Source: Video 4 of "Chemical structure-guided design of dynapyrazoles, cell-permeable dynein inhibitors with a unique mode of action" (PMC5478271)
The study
The authors redesigned the chemical structure of ciliobrevins, earlier inhibitors of the motor protein cytoplasmic dynein, and tested the new compounds on purified human dyneins and in cells. One cell test is intraflagellar transport, the two-way movement of particles along the primary cilium: anterograde is base to tip, retrograde (which depends on dynein 2) is tip to base.

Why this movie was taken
It is one of two example movies (Videos 3 and 4, same caption) of living mouse kidney cells (IMCD3) treated with 5 µM compound 8, one of the new compounds; Videos 1 and 2 are solvent controls (0.3% DMSO). Cells were serum-starved to form cilia. The only label is mNeonGreen-IFT88, an intraflagellar transport protein, shown in grey. Single panel, spinning disk confocal, 2 frames per second; printed clock (min:sec) runs 00:00 to 01:00. Scale bar 3 µm. The authors take the wider end of a cilium as its base. Treatment time before this movie is not stated; the earliest analysed time point was 5 min.

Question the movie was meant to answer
How do IFT88 particles move in each direction along the cilium in the presence of compound 8?

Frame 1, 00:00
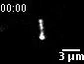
This IMCD3 kidney cell has grown a primary cilium, a microtubule-based antenna that cannot make its own proteins and so depends on intraflagellar transport. From other work, IFT88 is a subunit of the IFT-B complex, which assembles with IFT-A into trains at the base. Kinesin-2 hauls these trains along the axoneme to the tip, where they are remodelled, and dynein 2, carried out as cargo, then drives them home. Compound 8 is meant to block dynein's ATP-driven stepping, so retrograde trains should slow, stall or become fewer. Anterograde trains might suffer too, indirectly, if components fail to return.

At this moment mNeonGreen-IFT88 fills a cilium roughly 3.5 µm long. Its widest, brightest end, taken as the base, probably holds the pool of IFT proteins waiting to enter. Along the shaft IFT88 is concentrated in two partly merged clusters, with a dimmer stretch just above the base, and another cluster sits at the tip. The tip cluster could be trains turning around or trains failing to leave; normal cilia also hold IFT protein there, so it is not evidence of inhibition. The drug is already present, with no earlier view of this cilium, and a single frame cannot show which clusters move, or which way.

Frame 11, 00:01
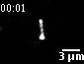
IFT88 is still moving inside this cilium with compound 8 present, and the clearest movement is probably retrograde. Of the two partly merged shaft clusters, the one nearer the base shifts about 0.3 µm toward it and dims over roughly a second, opening a gap behind it and filling the sparse stretch just above the base. The simplest reading is a train still being pulled home by dynein 2, so block of the motor would be incomplete here. However, a train leaving the base as another fades could look similar, because particles overlap at this resolution, and one short shift cannot show whether the speed is reduced.

The shaft cluster nearer the tip hardly moves but dims, while the tip cluster lengthens toward the shaft. That may be an anterograde train merging with the tip pool or IFT88 starting to leave it; these frames do not separate the two. The base pool stays large and in place.

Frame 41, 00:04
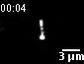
Dynein 2 is probably still carrying some IFT88 home despite compound 8, and the earlier retrograde reading now looks stronger. The shaft cluster nearer the base keeps moving baseward by about another 0.5 µm, stands out clearly just above the base at 00:02, and by about 00:03 touches the base pool, after which it fades. That suggests a train arriving and its IFT88 rejoining the pool. Its speed over the whole track is about 0.35 µm/s, close to many returns in this study's solvent-control cilia (mostly 0.3–0.5 µm/s), so this train shows no clear slowing.

Nearer the tip, IFT88 now forms an almost continuous stretch about 1 µm long, because the upper shaft cluster has joined the tip cluster. Its peak and lower border have begun to edge away from the tip, by 0.1–0.2 µm, so slow departure of trains is possible, though overlapping arrivals and departures could look the same. A small separate cluster stands out just below this stretch at 00:04. Half a second earlier a bead of similar size lay nearer the base, so an anterograde train coming up from the base is slightly favoured over one leaving the tip region; its next movement should tell.

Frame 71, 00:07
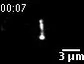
Transport now runs both ways: kinesin-2 is probably still delivering IFT88, while dynein 2 probably draws a large cluster very slowly away from the tip. The small shaft cluster left undecided at 00:04 moves tipward at roughly 0.7 µm/s and merges with the IFT88-rich stretch near the tip by about 00:05, which favours a train coming up from the base. A second, fainter cluster appears just above the base pool at 00:06 and probably joins the same stretch by 00:07.

Meanwhile the centre of that distal stretch shifts baseward from about 2.4 to 1.9 µm above the base pool's centre, near 0.1–0.15 µm/s. A small spot stays at the tip, and by 00:06.5 a dimmer gap opens between the two. Incoming trains joining the lower edge could lengthen the cluster, but they would not explain why its upper border retreats from the tip. Slow retrograde departure therefore fits best, well below the speed of the first return here, as expected if compound 8 hinders dynein 2 on some trains more than others. No retrograde train clearly crosses the lower shaft, so none of this IFT88 is yet home.

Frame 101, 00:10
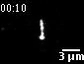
Dynein 2 is probably still drawing the distal IFT88 cluster home, very slowly, and kinesin-2 probably launches another anterograde train beneath it. The cluster's lower border creeps another 0.2 µm toward the base in three seconds, at under 0.1 µm/s, extending the departure seen since about 00:04. The long cluster first blends with the tip spot, then resolves by about 00:09.5 into two beads roughly 0.6–0.7 µm apart, the lower one about 1.45 µm above the base pool's centre. A slow retrograde train ahead of paused or newly arrived IFT88 would explain this pattern, although anterograde trains joining the cluster from below could also shift its lower border. The pace fits dynein 2 hindered by compound 8 without proving it.

At 00:09 the lower shaft is sparse; a shoulder then rises from the base pool, and by 00:10 it is a distinct cluster about 0.5 µm above the base. No cluster crossed the lower shaft beforehand, so departure from the base fits better than a retrograde arrival, though its next movement should confirm this. Weak signal on the lower shaft near 00:08 may also have fed the distal cluster, but it is too faint to track.

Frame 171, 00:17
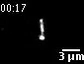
Kinesin-2 probably delivers new trains to the tip first, and dynein 2 then returns some IFT88 slowly while most of it stays in the shaft. The cluster launched at 00:10 climbs from about 0.5 to 1.2 µm in half a second, leaving a gap above the base pool, and a bright patch continues through the shaft material to about 2 µm by 00:12. That is roughly 0.7 µm/s, although the crowded shaft hides parts of the path. A second bead leaves the pool at about 00:11 and joins the shaft cluster by 00:12–00:12.5. The tip then gains roughly a third in brightness between 00:12 and 00:13.5, as expected if these trains arrive.

Movement then favours return. From 00:13 to 00:14.5 a small bead below the shaft cluster creeps from about 0.95 to 0.6 µm above the pool's centre, near 0.2 µm/s. It is gone by 00:15, when the pool tapers up into the shaft. A slow retrograde train entering the pool explains this best, though a fresh train leaving at the same moment is possible.

The remaining shaft cluster starts to edge baseward from 00:15, near 0.1 µm/s, while the tip spot holds its place above a dimmer gap. Slowed dynein 2 would fit both slow movements.

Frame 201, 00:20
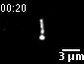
Dynein 2 is probably drawing one IFT88 cluster very slowly toward the base while most of the shaft material stays behind, the clearest sign so far of slow retrograde movement. The proximal end of the shaft cluster edges baseward from 00:17, narrows into a bead by about 00:19, and sits roughly 1 µm above the centre of the base pool at 00:20. It has moved only about 0.2–0.3 µm in three seconds, near 0.1 µm/s, well below the earlier retrograde track here. The tip and base stay put, so the whole cilium is not shifting.

A motor partly blocked by compound 8 would fit, but so would a pausing train, or anterograde material joining the bead unresolved. A second bead farther up the shaft barely travels, and the tip spot persists as the dim gap below it partly fills. No bead crosses into the base pool, so the return is not complete.

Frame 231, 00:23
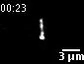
Dynein 2 is probably still drawing the same IFT88 cluster home, slowly enough to suggest an impaired motor. The bead nearest the base moves about another 0.3–0.4 µm baseward, again near 0.1 µm/s, in small shifts without a clear reversal. By 00:23 its signal joins the base pool, though its peak remains roughly 0.6 µm above the pool's centre, so the IFT88 is arriving rather than fully returned. Repeating this pace for about six seconds weakens the idea of one brief pause. In other work on untreated IMCD3 cilia, retrograde IFT averaged 0.39–0.46 µm/s [PMC4171540], and most returns in this study's solvent-control movies run at 0.3–0.5 µm/s. This train is therefore several times slower, but the quicker track seen here earlier means any block is uneven or partial.

The next IFT88 bead stays about 2 µm above the base, and the tip cluster also holds still. The dimming gap below this bead shows that the lower cluster moves independently. Stalled trains would fit, but so would anterograde trains pausing. A new train leaving the base could also help fill the bridge. No anterograde train clearly crosses the shaft.

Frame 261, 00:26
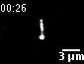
Dynein 2 probably finishes the slow return followed since 00:17, and kinesin-2 then sends a new train outward. The IFT88 bead near the base shrinks and moves closer to the pool by 00:24, then disappears into it by about 00:24.5, so compound 8 has slowed this train at most, not held it in the cilium.

About half a second later, another bead stands roughly 0.6 µm above the pool's centre. It is near 0.9 µm at 00:25.5, and by 00:26 the main shaft cluster has lengthened at its basal end while the lower shaft has cleared. A train climbing at roughly 0.7 µm/s and reaching the cluster explains this order best and matches the earlier anterograde tracks. Reversal of the same IFT88 near the base cannot be excluded; in other work on Chlamydomonas, part of the IFT-B protein from returning trains is reused directly in new anterograde trains [PMC5451262].

The upper shaft cluster and tip spot stay in place throughout. One return has therefore taken about nine seconds to cover less than 1 µm, whereas the outbound train covers a similar distance in about one second. That contrast fits impaired dynein 2 with kinesin-2 still working.

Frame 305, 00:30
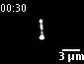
Kinesin-2 probably carries the train that left the base near 00:25 right through the shaft cluster to the tip. Its signal lifts off the cluster's basal end by 00:26.5, brightens the cluster's upper half at about 2 µm by 00:27, fills the gap below the tip at 00:27.5 and reaches the tip at 00:28. The tip spot then separates again, about 30% brighter than at 00:26. All these positions fall on one line at about 0.7 µm/s from base to tip, so a single train crossing the whole cilium in roughly three seconds explains them better than separate movements, although overlap with the cluster cannot rule out an exchange of IFT88 there.

The shaft cluster remains behind near 1.8 µm, almost unmoved. It therefore holds IFT88 that is paused or stalled, while outbound trains pass it freely. Compound 8 hindering dynein 2 would leave returning trains in that state, but their direction is not shown.

The tip keeps most of its larger load to 00:30, though two seconds of retention could be ordinary turnaround. Faint IFT88 on the lower shaft resolves by 00:30 into a bead about 0.8 µm above the base pool's centre. It could be a new train leaving or a slow return; it has not moved enough to tell.

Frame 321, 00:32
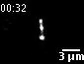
Kinesin-2 is probably carrying the IFT88 bead left undecided at 00:30 outward into the main shaft cluster. By 00:31 the bead has merged into a continuous strand reaching down to just above the base. Half a second later the lower end of that strand is brighter, while a clear gap separates it from the base pool. By 00:32 the strand's lower edge has drawn tipward by about 0.4–0.5 µm, and IFT88 has gathered into a compact, brighter cluster about 1.6 µm above the pool's centre. An anterograde train leaving the base behind explains this order best, although part of the strand could have returned to the pool unresolved.

The tip spot stays separate and in place, and no retrograde train clearly crosses the lower shaft. Delivery without visible return again fits dynein 2 hindered by compound 8, but two seconds cannot exclude a normal lull. Faint IFT88 remaining on the lower shaft is too weak to assign a direction.

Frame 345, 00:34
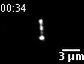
Kinesin-2 probably delivers the train that left the base near 00:31 to the tip, repeating the run seen from 00:25 to 00:28. The bright shaft cluster stretches tipward at 00:32.5, and by 00:33 it forms an almost continuous strand with the tip spot. The strand then divides into a larger tip cluster and a smaller shaft bead at 00:33.5. The leading signal stays on one line at about 0.7 µm/s from the base to the tip, the clearest anterograde track in the record so far, and the tip brightens by roughly a fifth to a quarter as it arrives. Kinesin-2 therefore still runs well with compound 8 present.

The remaining bead stays about 1.5 µm above the base pool's centre, so the compact cluster at 00:32 probably combined the passing train with IFT88 that was paused or stalled. The tip keeps its added load to 00:34, and its signal extends slightly down the shaft, perhaps from later arrivals or the start of departure. No return is resolved. Impaired dynein 2 could explain this, but so could ordinary turnaround. Faint IFT88 on the lower shaft still shows no clear direction.

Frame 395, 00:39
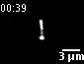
Dynein 2 may be starting to draw IFT88 slowly out of the tip, but no train gets home in these five seconds. The tip cluster keeps its added load and its lower border until about 00:36. That border then slips about 0.3 µm baseward by 00:38, the tip narrows, and by 00:39 IFT88 runs almost evenly down to the shaft bead. The spreading amounts to roughly 0.15 µm/s, similar to the slow returns followed earlier and consistent with a motor hindered by compound 8. Anterograde IFT88 leaving the shaft bead could fill the same gap, and no separate particle settles the direction.

The shaft bead stays at 1.5 µm above the base pool's centre throughout, within about 0.05 µm, since 00:33.5. Such stillness for nearly six seconds suggests a paused or stalled train, unless arrivals exactly replace departures there. In this study's solvent-control cilia, by contrast, most resolved shaft particles keep moving. Faint IFT88 on the lower shaft fluctuates and forms a weak bead near 0.8 µm by 00:39, which could be a new train leaving or a slow return. The base pool shows no clear change.

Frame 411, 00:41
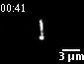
Dynein 2 is probably still drawing IFT88 out of the tip. The slow departure suspected at 00:39 now looks somewhat stronger, though no return to the base is certain. The tip narrows further by 00:41, while IFT88 just below it first thickens, around 00:40, and is then strongest farther down the shaft. A retrograde train leaving the tip would explain this order, but the signal joins the cluster already there, so its speed cannot be trusted.

Near the base, the weak bead sharpens about 0.8 µm above the pool's centre at 00:40. Half a second later it has blurred into a faint strand while the pool tapers upward, and at 00:41 a bead stands at about 0.65 µm. One particle creeping home at 0.1–0.2 µm/s would fit a motor slowed by compound 8. However, kinesin-2 could instead have carried the first bead outward as a second train left the pool. The lower edge of the shaft cluster barely moves, so much of that IFT88 still lingers.

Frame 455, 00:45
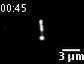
Kinesin-2 is probably refilling the tip, ending the slow loss of IFT88 followed since about 00:36. The bead just above the base pool at 00:41 shifts tipward by about 0.3 µm within half a second, trailed by a strand from the pool, so it now looks like a departing train rather than a creeping return. At 00:42 the shaft cluster is brightest near 1.5 µm and at 00:43.5 near 2.1 µm; at 00:44.5–00:45 a larger, brighter tip cluster separates from the shaft. These steps fit one outbound train at about 0.6 µm/s, although the thick shaft cluster hides its middle course, so the link is less certain than for the runs of 00:25–00:28 and 00:31–00:33.5.

The tip is at its dimmest from about 00:42.5 to 00:43.5, roughly 40% below its level at 00:35. IFT88 had therefore been leaving it, presumably with dynein 2, before the refill, and much of it probably thickened the shaft cluster below.

Near the base, another bead about 0.7 µm up at 00:42 fades by 00:43, so it could have either entered the pool or climbed away. No return to the base is certain. Outbound traffic thus persists with compound 8 present, while the lingering shaft IFT88 fits hindered dynein 2 without proving it.

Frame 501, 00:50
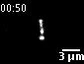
Dynein 2 is probably drawing the main shaft cluster home, in the clearest retrograde movement since the return followed from 00:17 to 00:24. The IFT88 peak lingers near 1.5 µm above the base pool's centre until about 00:47, then moves to about 0.95 µm by 00:50, near 0.2 µm/s, without a visible reversal. Faint IFT88 on the lower shaft joins the cluster around 00:46–00:47 and may lengthen its lower end, but it would not explain why the upper edge also retreats from the tip side, by about 0.7 µm between 00:47 and 00:50. The tip and base hold still.

The shaft IFT88 that had seemed paused or stalled is therefore at least partly mobile. This train moves about twice as fast as the earlier creeping one, yet still below most returns in this study's solvent-control cilia (0.3–0.5 µm/s). A long wait followed by a slow run fits dynein 2 slowed or intermittent rather than fully blocked by compound 8, though one cilium without its own untreated record cannot prove this.

The tip cluster also stretches baseward by 00:48, and a bead separates below it by 00:50. It may be a departing retrograde train, or IFT88 sent tipward from the shaft cluster. No train has yet entered the base pool.

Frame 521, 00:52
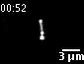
Dynein 2 is probably still bringing the main shaft cluster home, and this return is now nearly complete. The IFT88 peak moves from about 0.95 to 0.7 µm above the base pool's centre in two seconds. That averages roughly 0.1–0.15 µm/s, with much of the shift in the first half second and only a slight creep afterwards. The cluster also compacts into a round bead, and by 00:52 a bridge joins it to the pool, either as the train begins to arrive or as a new one leaves.

The small bead below the tip dims and spreads into the gap beneath it by about 00:50.5, leaving a compact tip and an even, faint strand. The tip does not visibly gain IFT88, so baseward departure is somewhat favoured, but no particle can be followed through the strand.

The upper shaft is now clearing, so its IFT88 was not permanently trapped; this fits slowed or intermittent dynein 2 better than complete block by compound 8.

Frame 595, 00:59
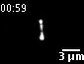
Kinesin-2 probably sends two trains out while dynein 2 completes the slow return followed since about 00:47. The IFT88 bead pauses about 0.65–0.7 µm above the base pool's centre until 00:53, merges with the pool into a wedge by 00:54, and is no longer separate at 00:55. Compound 8 therefore did not prevent this return, although part of the bead may have left outward.

As the bead merges, a weaker outbound cluster emerges above it: it stands near 1.3 µm at 00:54, 1.5 µm half a second later and 1.9 µm at 00:55, then nears the tip by 00:55.5. That is about 0.6 µm/s toward the tip, so anterograde transport explains this brightening better than IFT88 coming down from the tip. The tip brightens slightly around 00:56–00:56.5, as arrival would predict. Its cargo could have come from the pool or, by reversal, from the bead.

A second train follows: a shoulder reaches about 0.8–1 µm at 00:58, and a cluster lies near 1.6 µm at 00:59 and 1.9 µm half a second later, with a gap below. This is about 0.7 µm/s, matching earlier anterograde tracks.

This cilium thus shows repeated, brisk delivery with slow, intermittent returns, but without its own untreated record it cannot establish how much the drug slowed dynein 2.

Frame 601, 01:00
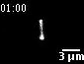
Kinesin-2 is probably still moving IFT88 outward as the record ends. The shaft cluster last seen near 1.9 µm above the base pool's centre at 00:59 is no longer separate at 01:00. IFT88 now fills the gap between it and the tip, and the strand is brightest just below the tip, as expected if the train climbed another 0.3–0.4 µm. The tip looks slightly smaller rather than larger, so the train has probably not yet arrived, and IFT88 leaving the tip could also have filled part of the gap.

Near the base, the pool's upward shoulder shrinks while faint IFT88 bridges the former gap above it. Another train setting off would explain both changes, but part of the shoulder may instead have sunk into the pool.

Over the minute, anterograde movements recur at about 0.6–0.75 µm/s, while most returns run at 0.1–0.2 µm/s and one early return reaches about 0.35 µm/s. In this study's two solvent-control movies most returns run at 0.3–0.5 µm/s. This suggests that compound 8 leaves dynein 2 slowed or intermittent rather than fully blocked, but only comparison across many cilia can test that.

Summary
The primary cilium depends on intraflagellar transport. From other work, kinesin-2 hauls IFT trains from base to tip, and dynein 2 brings them back. Compound 8 is meant to weaken dynein 2. In this roughly 3.5 µm cilium, IFT88 stays concentrated at the base, at the tip and in shifting shaft clusters. One cluster returns fairly quickly at 00:00–00:03, about 0.35 µm/s. A larger one then leaves the tip very slowly (00:03–00:10, near 0.1 µm/s). Outbound trains run at about 0.6–0.75 µm/s: most clearly from base to tip at 00:25–00:28 and 00:31–00:33.5, and probably at 00:03–00:05, 00:10–00:13, 00:41–00:44.5, 00:53–00:55.5 and 00:57.5–01:00. They pass the lingering shaft IFT88, and the tip brightens as several arrive. Slow returns reach the base at about 00:15, at 00:24.5 (near 0.1 µm/s from 00:15) and by 00:54–00:55 (about 0.2 µm/s from 00:47 to 00:50, then slower). Between them, IFT88 lingers in the shaft. By 01:00 the shaft signal is thinner, while base and tip remain loaded.

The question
IFT88 still moves both ways with compound 8 present, but unequally. Anterograde trains recur and cross the cilium in 3–4 s, as fast as in the two solvent-control movies (about 0.45–0.9 µm/s). Most retrograde movement is slow, 0.1–0.2 µm/s, with long pauses, against mostly 0.3–0.5 µm/s in the solvent controls and 0.39–0.46 µm/s reported for untreated IMCD3 cilia [PMC4171540]. The other compound 8 movie shows the same asymmetry. This fits dynein 2 that is slowed or intermittent rather than blocked, with kinesin-2 largely spared. One early return at near-control speed shows the effect is uneven. These are few tracks from few cilia, trains overlap in so short a cilium, and there is no pre-drug record of this one, so the size of the effect needs many cilia.

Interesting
First, IFT88 lingers near 1.8 µm (00:18–00:31) and later near 1.5 µm above the base (00:33–00:47), then creeps home, while outbound trains pass. The differing positions argue against one fixed obstacle; retrograde trains waiting for enough active dynein 2 would fit. Confidence is moderate for the lingering and low for the cause. Kymographs before and after drug, with labelled dynein 2 and an axoneme marker, would test this.

Second, the tip fills in steps, by 00:13.5, 00:28, 00:33.5 and 00:44.5, as outbound trains arrive or probably arrive, and empties gradually (down about 40% from 00:35 to 00:42.5). Quick delivery and slow export would produce this pattern. Confidence is moderate. Photoactivating IFT88 at the tip, with and without compound 8, would measure dwell time and export.

Third, the tip does not progressively swell, although loss of the dynein 2 subunit WDR60 makes IFT88 accumulate in cilia [PMC10110421]. Exposure may be too short, or residual dynein 2 may suffice. Confidence is moderate, as bleaching and saturation could hide accumulation. Bleach-corrected imaging over hours, across doses and after washout, would distinguish these.

